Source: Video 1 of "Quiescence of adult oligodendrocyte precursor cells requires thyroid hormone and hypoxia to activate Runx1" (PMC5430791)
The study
The authors purify OPCs from the optic nerves of postnatal day 7 rats, culture them in serum-free medium containing the mitogen PDGF at different oxygen levels, with or without thyroid hormone (TH), and examine their division, shape, movement and differentiation.

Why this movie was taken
It is the control without TH, for comparison with a matching movie of cells kept with TH. The cells were cultured in 1.5% O2 without TH, passaged once on day 14 and filmed on day 21. It is a single panel of time-lapse differential interference contrast images of living cells on poly-D-lysine/fibronectin-coated glass; there is no fluorescent marker. One image was taken every 15 min for 24 h (97 frames). The printed clock reads 00:00 in both the first and last frames; it probably restarts after 24 h, though this is not stated. No scale bar is visible in the frames shown.

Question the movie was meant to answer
How do OPCs kept in low oxygen without TH look and behave over one day, in shape, movement and division?

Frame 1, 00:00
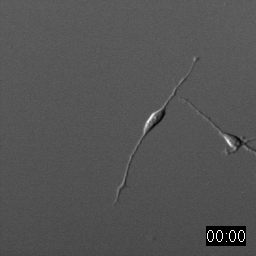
These are oligodendrocyte precursor cells, the dividing, migratory progenitors that later make myelin. PDGF in the medium acts through its receptor, PDGFRα, to keep such cells surviving, cycling and moving. In other work, thyroid hormone acts through nuclear receptors to help them leave the cell cycle and differentiate. The effect of low oxygen is less settled: forced HIF activation holds precursors immature in mice (reviewed in PMC4290546), yet 1% O2 hastened maturation in cultured precursors (PMC2649433). With 1.5% O2 and no TH, this culture lacks one differentiation cue, so the movie tests whether the cells stay simple, motile and mitotic over a day.

At the start, both cells look like immature precursors. The central cell has the classic bipolar form: a spindle-shaped body, which must house the nucleus, drawn out into two long, nearly unbranched processes. One tip splays into a small fork, probably an actin-rich growth cone probing the fibronectin, while microtubules presumably stiffen the shafts. Its neighbour sends one long process toward it, stopping short of contact, and has several shorter processes at its opposite end, some of which may belong to a cell beyond the field.

Neither cell has the branched arbor or membrane sheets of an oligodendrocyte, and neither is rounded for mitosis. Shape alone cannot prove identity, and movement cannot be judged yet.

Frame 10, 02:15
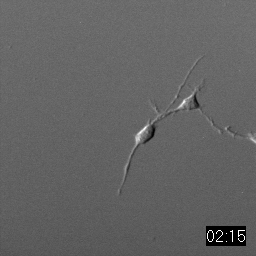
The neighbouring precursor migrates in a burst, which shows that these cells are motile. Its tip stays near the other cell's process while the body catches up, moving mostly between 00:30 and 01:30 as the leading process shortens and a thin process trails behind. This probably reflects adhesion of the tip to fibronectin, with actomyosin and microtubules drawing the nucleus forward.

The tip meets the central cell's process by about 01:00. The migrating body then slows, sends out several short processes and, by 02:00, lays one along that process toward the central cell body. Contact may have redirected its protrusion, but one encounter cannot separate this from an ordinary pause.

The central cell's body becomes more compact and shifts modestly away from the encounter, starting before contact, so repulsion alone cannot explain it. Neither cell divides. Another cell now reaches in from the field edge, supporting the earlier suspicion that some edge processes were not the neighbour's.

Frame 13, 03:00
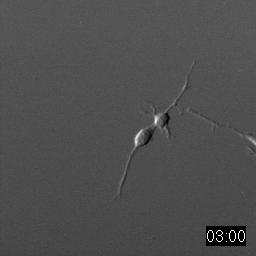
The migrating precursor travels along the central cell's process toward its body, in the direction its guiding process had already taken. Its body covers most ground between 02:15 and 02:30, then slows and almost touches the central cell at 03:00. The shared process probably serves as an adhesive track, with actomyosin pulling the nucleus forward. This contact does not repel the cell: it stays with its partner, though fibronectin alone could also support the movement.

As its body approaches, the precursor turns over short, forked protrusions on several sides within 15 minutes, consistent with rapid actin-driven probing. Its body becomes rounder but keeps these protrusions, so this is compaction rather than clear mitosis.

Its trailing process thins near the body, and a long process joined to the edge cell soon occupies nearly the same path. Retraction plus extension by the edge cell, or a stretched remnant left behind, could explain this. The central cell barely moves, its far process still anchored; neither cell divides.

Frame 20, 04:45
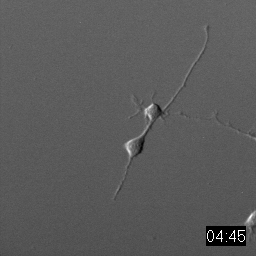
The central precursor now draws away from its partner while extending the process they share. Its body glides toward its far process until about 04:15, then drifts partly back. The opposite process elongates mostly between 03:30 and 04:15, running unbroken past the neighbour, which sits beside it. Because the tip advances as the body retreats, this is real outgrowth, probably microtubule extension behind an actin-rich tip, and not just stretching. The far process shortens as the body moves into it, and its tip forks and then simplifies.

The partner stays almost in place, its short protrusions repeatedly remodelled, so it is now multipolar and mostly probing. The edge cell's process reaches it by 03:15 and remains close or touching, becoming thin and beaded as that cell's body leaves view, probably under tension.

Contact repulsion could explain the central cell's retreat, but its return argues against lasting avoidance. No cell divides, and another enters at the edge.

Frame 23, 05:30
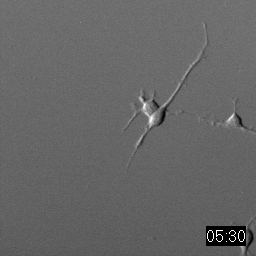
The central precursor reverses and migrates back against its partner, weakening contact repulsion as the reason for its earlier retreat. Its former leading process now trails: its tip withdraws steadily from 04:45, while the body barely moves until 05:00 and then surges along the opposite long process, reaching the partner by 05:15 and lying beside it by 05:30. The long process's far tip hardly advances, so it probably serves as an anchored track, with actomyosin, and perhaps microtubule motors, drawing the nucleus forward as the rear detaches. Process growth in the previous interval thus preceded this reversal. The paired bodies could suggest cytokinesis, but they approached as separate cells; neither divides.

The partner stays nearly in place, remodels its short protrusions and lengthens one away from the long process. A cell body, probably the edge cell returning, advances along the beaded process mainly from 05:00 to 05:15, then slows and sends out a forked side process. That process therefore acts as a leading guide, not just a stretched remnant.

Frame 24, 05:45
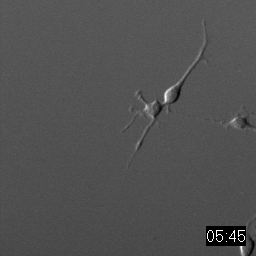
The central precursor moves straight past its partner and on along its long leading process, so the meeting was a pass and not a stop. Its body covers a little over one body length in 15 minutes, while the process tip advances only slightly. The process shortens mainly because the body moves into it, consistent with an anchored guide along which actomyosin, perhaps with microtubule motors, pulls the nucleus. A fine side branch appears on the shaft, but the cell stays essentially unbranched.

The old trailing process hardly retracts and keeps a local swelling. It now appears to join the partner's body, with a short link to the departing cell, so it may run under or beside the partner. Lagging adhesion could explain this, though ownership is uncertain here.

The partner stays put and reshapes its short protrusions. The edge cell loses its forked process, extends finer ones and slips back slightly as its beaded process fades, so its advance has stalled. No cell divides.

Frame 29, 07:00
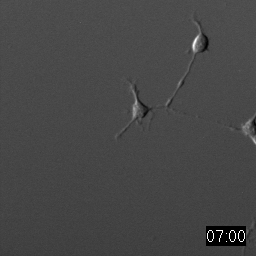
The central precursor completes its pass and pauses. Its body glides quickly until about 06:15, then slows as it nears its leading tip. That tip hardly advances until after 06:45, when it extends and veers sideways, probably as its actin-rich end probes for a new direction. The body becomes rounder but keeps both processes, so this may be a pause or the start of rounding for mitosis; the shape cannot tell them apart yet.

The old trailing process empties from beyond the partner by 06:00–06:15 while a tail with a swelling lengthens behind the departing cell. This supports the idea that it belonged to that cell and ran past the partner. The tail's end then stays nearly fixed, meeting fine strands from the partner and the edge cell. Cell contact or adhesion to fibronectin could anchor it and delay further movement.

The partner drifts slowly away and replaces many short protrusions with two main processes, one fork-tipped, suggesting renewed polarity. The edge cell's body retreats but its beaded process persists, so its earlier fading was not full withdrawal. No cell divides.

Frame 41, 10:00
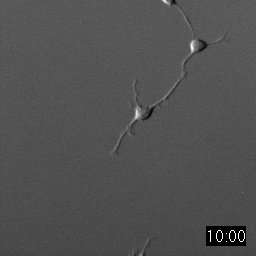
The central precursor divides, the first mitosis in this movie, so at least one cell here still cycles in 1.5% O2 without TH. Its body is nearly circular by 07:30 but keeps both processes until 07:45. By 08:00 it is a smooth sphere with its leading process gone and only a faint strand leading to its old tail, probably as adhesions are dismantled and cortical actomyosin stiffens. A cleavage furrow separates two similar daughters by 08:30, roughly along the mother's old process axis.

The daughters move apart on a thinning link, perhaps a cytokinetic bridge, though by 10:00 it may be a regrown process. They sprout processes by 09:00–09:30, so they repolarise quickly and stay simple. The partner meanwhile holds a process along the mother's tail path. It fills that path within 15 minutes of the tail's loss, bends where the tail bent and then thickens, so it may have lain along the tail already, or include a tail remnant. The nearer daughter grows back toward it and meets it by 09:45, perhaps guided by leftover adhesive traces. The partner also lengthens its opposite process. The edge cell leaves view by 08:00, and a process from another cell pokes in at a different edge by 08:15.

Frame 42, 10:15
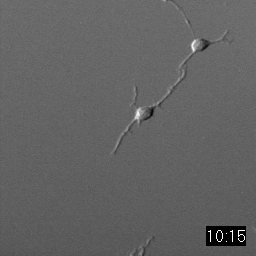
The far daughter keeps migrating away from its sister: its body has now left the field, while the link between them persists, thinner and with a small swelling. The near daughter's body hardly moves, so the link is not visibly dragging it. The swelling might be a midbody remnant, but an ordinary varicosity in a stretched or regrown process looks the same, so completion of abscission remains uncertain.

The near daughter's opposite process splits into a clear fork, probably as its actin-rich tip explores two directions. Where it meets the partner, the two processes now resolve as separate, overlapping ends lying side by side. This supports contact between two cells rather than continuity, without showing whether they adhere.

The partner's body stays put while its side branches shrink, a short spike appears at its base and its upper process shortens slightly and kinks. Both cells therefore pause their bodies while remodelling their processes, and remain simple, with no new division.

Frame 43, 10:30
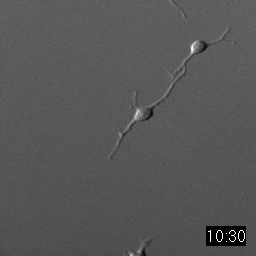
The sisters separate: the link between them breaks close to the near daughter, whose body is now smooth where it joined. The far daughter keeps a strand with a free end near the earlier swelling, so only the thin stretch between swelling and near daughter is lost. This fits abscission beside a midbody, but a stretched or regrown process letting go would look the same. The near daughter's body shifts only slightly toward the partner, so any tension released was small.

Free of its sister, the near daughter is bipolar. Its process advances past the partner's tip along the partner's shaft and sprouts a side spike, while both arms of its opposite fork lengthen. The overlap deepens rather than collapsing, arguing against repulsion; adhesion between the processes probably helps.

The partner's body stays put. It lengthens its lower process, adds a side branch there and loses its basal spike. The cell that had been reaching in at another edge since about 08:15 now shows its body, covered in short spikes; nothing links this spiky cell to the edge cell that left earlier. No cell divides.

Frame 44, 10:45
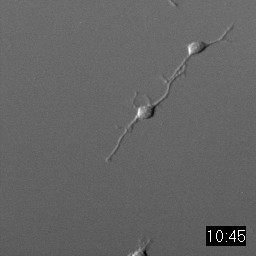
The near daughter and the partner tighten their contact. The daughter's process creeps further along the partner's shaft, carrying its side spike with it, and straightens, while the shaft bends more sharply where they join. This suggests that the processes adhere and transmit pull, though the partner could be reshaping its own shaft. Fine strands and loops now bridge the overlap, probably from actin-rich side protrusions, and the partner's tip thins without letting go.

The daughter's body becomes more spindle-shaped but hardly shifts. At its opposite end, one arm of the fork lengthens while the other fades to a thread, so the tip is probably settling on one direction.

The partner's body edges toward the daughter and rounds slightly. It lengthens its lower process, loses most of that process's side branch and sprouts a new fine one near its upper process. The far daughter's free strand withdraws nearly out of view, consistent with tail retraction or towing after release. No cell divides.

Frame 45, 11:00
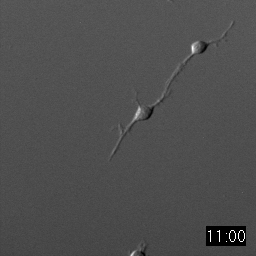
The near daughter and the partner zip their overlapping processes together. The loops between them close, the daughter's side spike disappears, and the two shafts now run almost flush, with the bend straightened and shifted toward the partner. Adhesion along the shafts, perhaps with tension, would explain this; the bodies move apart only slightly, so active remodelling probably contributes.

The daughter's body gives up its spindle shape and becomes compact and smooth. It divided only about 2.5 h ago and keeps both processes, so this is probably relaxed attachment or a pause rather than another mitosis. At its opposite end, the favoured arm lengthens slightly while the weaker thread shrinks to short stubs, supporting selection of one direction.

The partner's body tapers into the thickened base of its lower process, perhaps as cytoplasm shifts that way, but its centre barely moves and that tip retracts slightly. It loses a fine upper branch and sprouts a side branch below. The far daughter's strand has almost left view. No cell divides.

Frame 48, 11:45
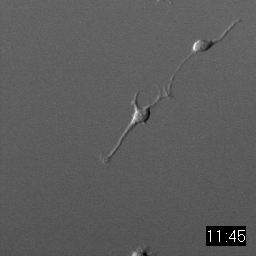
The near daughter and the partner unzip their processes, so the close alignment at 11:00 was reversible adhesion and not a lasting union. At 11:15 the partner's tip still reaches nearly to the daughter's body, while forked side branches spring from the overlap. Its process then appears to withdraw quickly, and by 11:45 only short, forked ends meet a thin daughter process. The bodies separate only slightly, so active retraction, probably with actin disassembly and actomyosin pull, contributes more than stretching. Contact repulsion could trigger it, but the long contact beforehand makes ordinary process turnover equally plausible.

Both cells strengthen their opposite ends. The daughter's body tapers toward its outer process, which straightens, loses its stubs and lengthens, suggesting renewed polarity away from the partner. The partner's lower tip splays like a growth cone as that shaft loses its side branch, while its fine upper branch thickens into a short forked process. The spiky cell at the field edge keeps remodelling its spikes; no cell divides.

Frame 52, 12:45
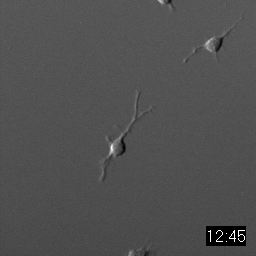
The partner and near daughter finally let go and migrate apart, each toward the end it had strengthened by 11:45. Their processes remain joined, sharply bent at the contact, at 12:00, but part by 12:15. The daughter's side recoils quickly to a swollen tip, then stalls. The partner's arm shortens more slowly, mostly after 12:30. The swift first recoil fits released tension plus actomyosin contraction; the bodies were already moving apart, so pull may have broken the adhesion.

The partner's body glides along its lower process until 12:30, then stops. Its splayed tip holds at first, then advances, probably providing traction. Behind it, two formerly separate processes now branch from one drawn-out stem, while the upright arm's tip stays anchored. This Y-shaped tail reflects body movement, not differentiation-like branching.

The daughter's body stalls after 12:15 and by 12:45 sprouts a third, fine process, so it is probing again. At 12:15 a cell's body comes into view almost where the far daughter's left about two hours earlier. It may be the far daughter returning, but the gap prevents proof. No cell divides.

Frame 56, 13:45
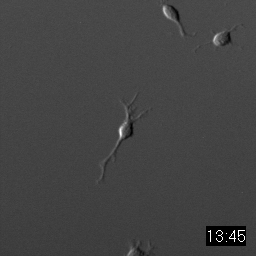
The partner reverses and migrates back into its Y-shaped tail, so its retreat after parting was not a lasting change of polarity. The body climbs the stem mostly between 13:00 and 13:30, then slows near the fork. The upright arm's tip and the opposite tip stay nearly fixed, so the stem shortens while the process behind lengthens, probably as actomyosin shifts the nucleus between two anchored ends. The Y's side arm collapses to stubs by 13:00 and regrows by 13:30; the upright arm sprouts a fine branch. These look like actin-driven searches for direction, not a differentiating arbor.

The near daughter edges further away until about 13:15, then stalls. Its body becomes rounder and its processes thin, but they persist, so mitosis is not evident.

The newcomer loses its process, regrows it by 13:30, and only then surges into view behind it, bipolar and heading toward the daughter. Protrusion again precedes body movement. Its tip turns just short of contact. No cell divides.

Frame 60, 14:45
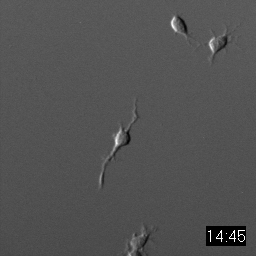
The partner abandons its return and prunes its Y-shaped tail. The side arms collapse mostly by 14:15, leaving one upright arm and small spikes near the body, which supports their being temporary probes. The body stays nearly still until 14:30, then slips toward the lower process. Only then does the upright tip retract and its shaft kink, probably as adhesion fails and tension is lost, while the lower tip advances slightly. Polarity is shifting again.

The newcomer advances until about 14:15 and its process meets the near daughter's, which has shortened. It then stalls and backs off slightly as its leading process thins and frays and its rear process withdraws. Contact inhibition is plausible, but an ordinary pause fits too.

The daughter swaps its outer process for many spikes, then builds a thicker process from a stub seen at 14:30, and its body tapers into it. This repolarisation weakens mitosis as the reason for its earlier rounding. The spiky cell, irregular in outline, surges into view after 14:30. No cell divides.

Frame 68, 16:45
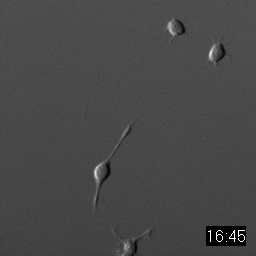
The partner commits to the polarity it was building at 14:45 and migrates steadily along its lower process, the most sustained run since it parted from the daughter. Its body covers roughly one and a half body lengths by 16:30, then slows. The lower tip forks and creeps forward, advancing most between 16:00 and 16:30, so new outgrowth replaces much of the process the body enters. The upper process withdraws until about 15:45, then holds its tip while the shaft straightens and lengthens. That fits tension on an anchored tail; the swelling there at 16:45 may be gathered cytoplasm. Spikes around the body come and go, leaving a clean bipolar precursor.

The newcomer and daughter lose contact. The newcomer's process thins to a thread by 15:30 and withdraws by 16:00; its body rounds, then regrows a short process, so mitosis is unproven. The daughter drifts into its thick process and becomes compact, so that repolarisation was brief. The spiky cell backs off, consolidating its spikes into two arms. No cell divides.

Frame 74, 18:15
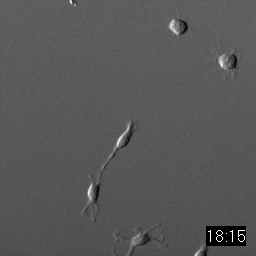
The partner divides, the second mitosis here, so at least two of these precursors were still cycling in 1.5% O2 without TH. At 16:45 it was still bipolar; by 17:00 it is a rounded body with only a faint strand along its former upper process, and by 17:15 two daughters lie along the old process axis. Rounding and cleavage therefore fit within about 30 minutes, so the cell was probably already preparing for mitosis as its run slowed.

The daughters sprout processes almost at once, and by 17:30–17:45 these reach about where the mother's tips had been. Retraction fibres or adhesive traces could guide this memory of polarity. The sisters separate mostly by 18:00 on a thinning link, a cytokinetic bridge or stretched process. The lower sister fans out several processes, probably probing.

The newcomer and near daughter stay compact without dividing: one loses its short process, while the other drifts away with shifting spikes. The spiky cell advances and becomes multipolar with forked arms, which alone does not show differentiation. Another cell enters at the edge.

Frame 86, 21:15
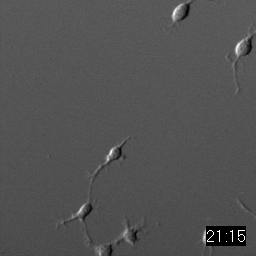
The two compact precursors repolarise and start moving again without visibly dividing, so their rounding was probably a migratory pause, not mitosis. One builds a long process by 19:15, but from 20:15 grows another on its opposite side; its body shifts that way and the first process remains as a thin tail. The other also grows opposing processes, then follows the later one. A first process therefore does not fix direction; competition among actin-rich tips, settled by adhesion, is probable.

The newborn sisters' separation was temporary. The upper sister moves back along their link, roughly halving the distance between the bodies by 19:30. It edges off until 20:15 and closes in again at 20:30; then the gap reopens, mainly because the lower sister leaves. By 20:45 the link is sharply kinked at branched ends, favouring two processes in contact over a persisting bridge; it later straightens, probably under tension.

The lower sister's long process meets a cell that entered by 20:15, itself linked to the spiky cell, and sprouts a second arm. The spiky cell stays multipolar.

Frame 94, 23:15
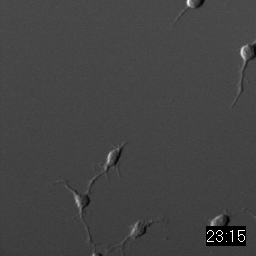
The sister precursors break contact and rejoin, so they are now two independent cells whose processes touch and let go. This confirms that their recent link was not a persisting cytokinetic bridge. By 22:00 the lower sister has lost the old link and swung its body toward a new process, whose base the upper sister's process meets. At 22:30 a gap separates them, yet by 22:45 the upper sister's process again reaches the lower sister's body. Its hold looks thinner at 23:00 and is clear again at 23:15. Its short side branches form and vanish within 15–30 minutes, consistent with actin-driven probing.

The lower sister also withdraws from the cell below by 22:15, then regrows that process to meet it by 22:45, as its body drifts back. Reversible adhesion plus process turnover would explain both encounters.

The spiky cell trades many spikes for two main arms, weakening any reading of its multipolar shape as differentiation. One formerly compact cell moves to the field edge and stays half in view, trailing a thin process. The other's "tail" lengthens mostly by 22:00 while its body barely moves, so it grew and was not merely stretched; after that its tip holds. No cell divides.

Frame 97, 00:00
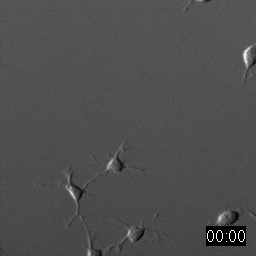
The sister precursors close on each other and then draw apart again while still in contact, ending the day as they have spent much of it: probing, touching and reversing. Their bodies come closest at 23:45. By 00:00, which follows directly from 23:45 and so marks 24 h, their shared process has lengthened and thinned, as expected if adhesion holds while the bodies move.

The lower sister's link to the cell below opens into a splayed tip at 23:30, rejoins by 23:45, then shows a fork with one free arm, so this too looks like reversible contact. Its upper end splays, while the upper sister swaps length in one process for a new side process; both fit actin-driven search.

The spiky cell puts out many spikes again. The other precursor's long "tail" shortens abruptly after 23:45, leaving only a faint strand along its old path, as expected of a retracting process.

No cell divides here. Over 24 h, two mitoses, frequent reversals and no mature arbor show immature, motile precursors, but only the TH comparison can test the hormone's role.

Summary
These oligodendrocyte precursors migrate by sending out a process that anchors and guides the body, probably through actin-rich tips on fibronectin and actomyosin pulling the nucleus forward. Bursts alternate with pauses and reversals. The central precursor backs away from its partner (03:00–04:15), returns, and glides past it along its long process by 06:15. It then rounds up and divides (07:30–08:30). One daughter leaves and may be the cell that enters at the same place at 12:15. The other overlaps processes with the partner (09:45–11:45), then parts from it by 12:15.

The partner reverses direction repeatedly, makes a sustained run from 14:45, and divides at 17:00–17:15. Its daughters separate, touch and let go, and are still in contact at 24 h. Other cells turn compact, then repolarise without visibly dividing, while a spiky cell that entered later alternates between a few arms and many spikes. PDGF in the medium probably sustains this cycling and motility, but nothing here reports its signalling or the oxygen response.

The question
The movie answers this clearly in description, for a handful of cells. Without TH in low oxygen, the precursors are mostly bipolar or sparsely branched (00:00, 10:45, 14:45). They migrate in reversible bursts (05:00–06:15, 14:45–16:30), and at least two divide (07:30–08:30, 17:00–17:15). Several cells become multipolar, including at 24 h, but their branches are short-lived and none forms a mature arbor or membrane sheets. Division rate is uncertain because cells enter and leave the field. Identity rests on shape and purification, without a marker.

In the matching movie with TH, the one cell followed keeps several short, branching processes, stays within about two body widths of its start and does not divide in 24 h. The contrast fits TH restraining division and movement. One TH cell cannot establish this, and only the cells without TH are described as passaged. Both movies are at 1.5% O2, so neither tests oxygen.

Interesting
First, daughters regrow processes along the mother's axis, nearly to her former tips in the second division (17:30–17:45). In the first (09:00–09:45) the partner's process already lay along the tail path, and the near daughter also sprouted sideways. Retraction fibres or adhesive traces may preserve polarity through mitosis; in other cells they are proposed to orient the spindle, though cell-intrinsic cues can also do this (PMC7521479). Confidence is moderate for the second division and low for the first. Image actin and membrane through division, and test micropatterned or laser-cut fibres.

Second, precursors overlap processes and rejoin after parting (09:45–12:15, 20:45–24:00). In the adult mouse brain, growing filopodia of such precursors retract on contact and the cells keep separate domains (described in PMC5903643), so repulsion may be weak or delayed here. I am confident of repeated contact, but not of molecular adhesion. Some of these pairs are sisters or possible sisters. Compare retraction after contact with spontaneous retraction, across densities and with adhesion molecules blocked.

Third, a new process often precedes body movement, yet the first does not always win (19:15–21:15). Competing tips may set direction, and rounding may be a pause between choices. Confidence is moderate. Track the centrosome, nucleus and actin, and detach single tips by laser.

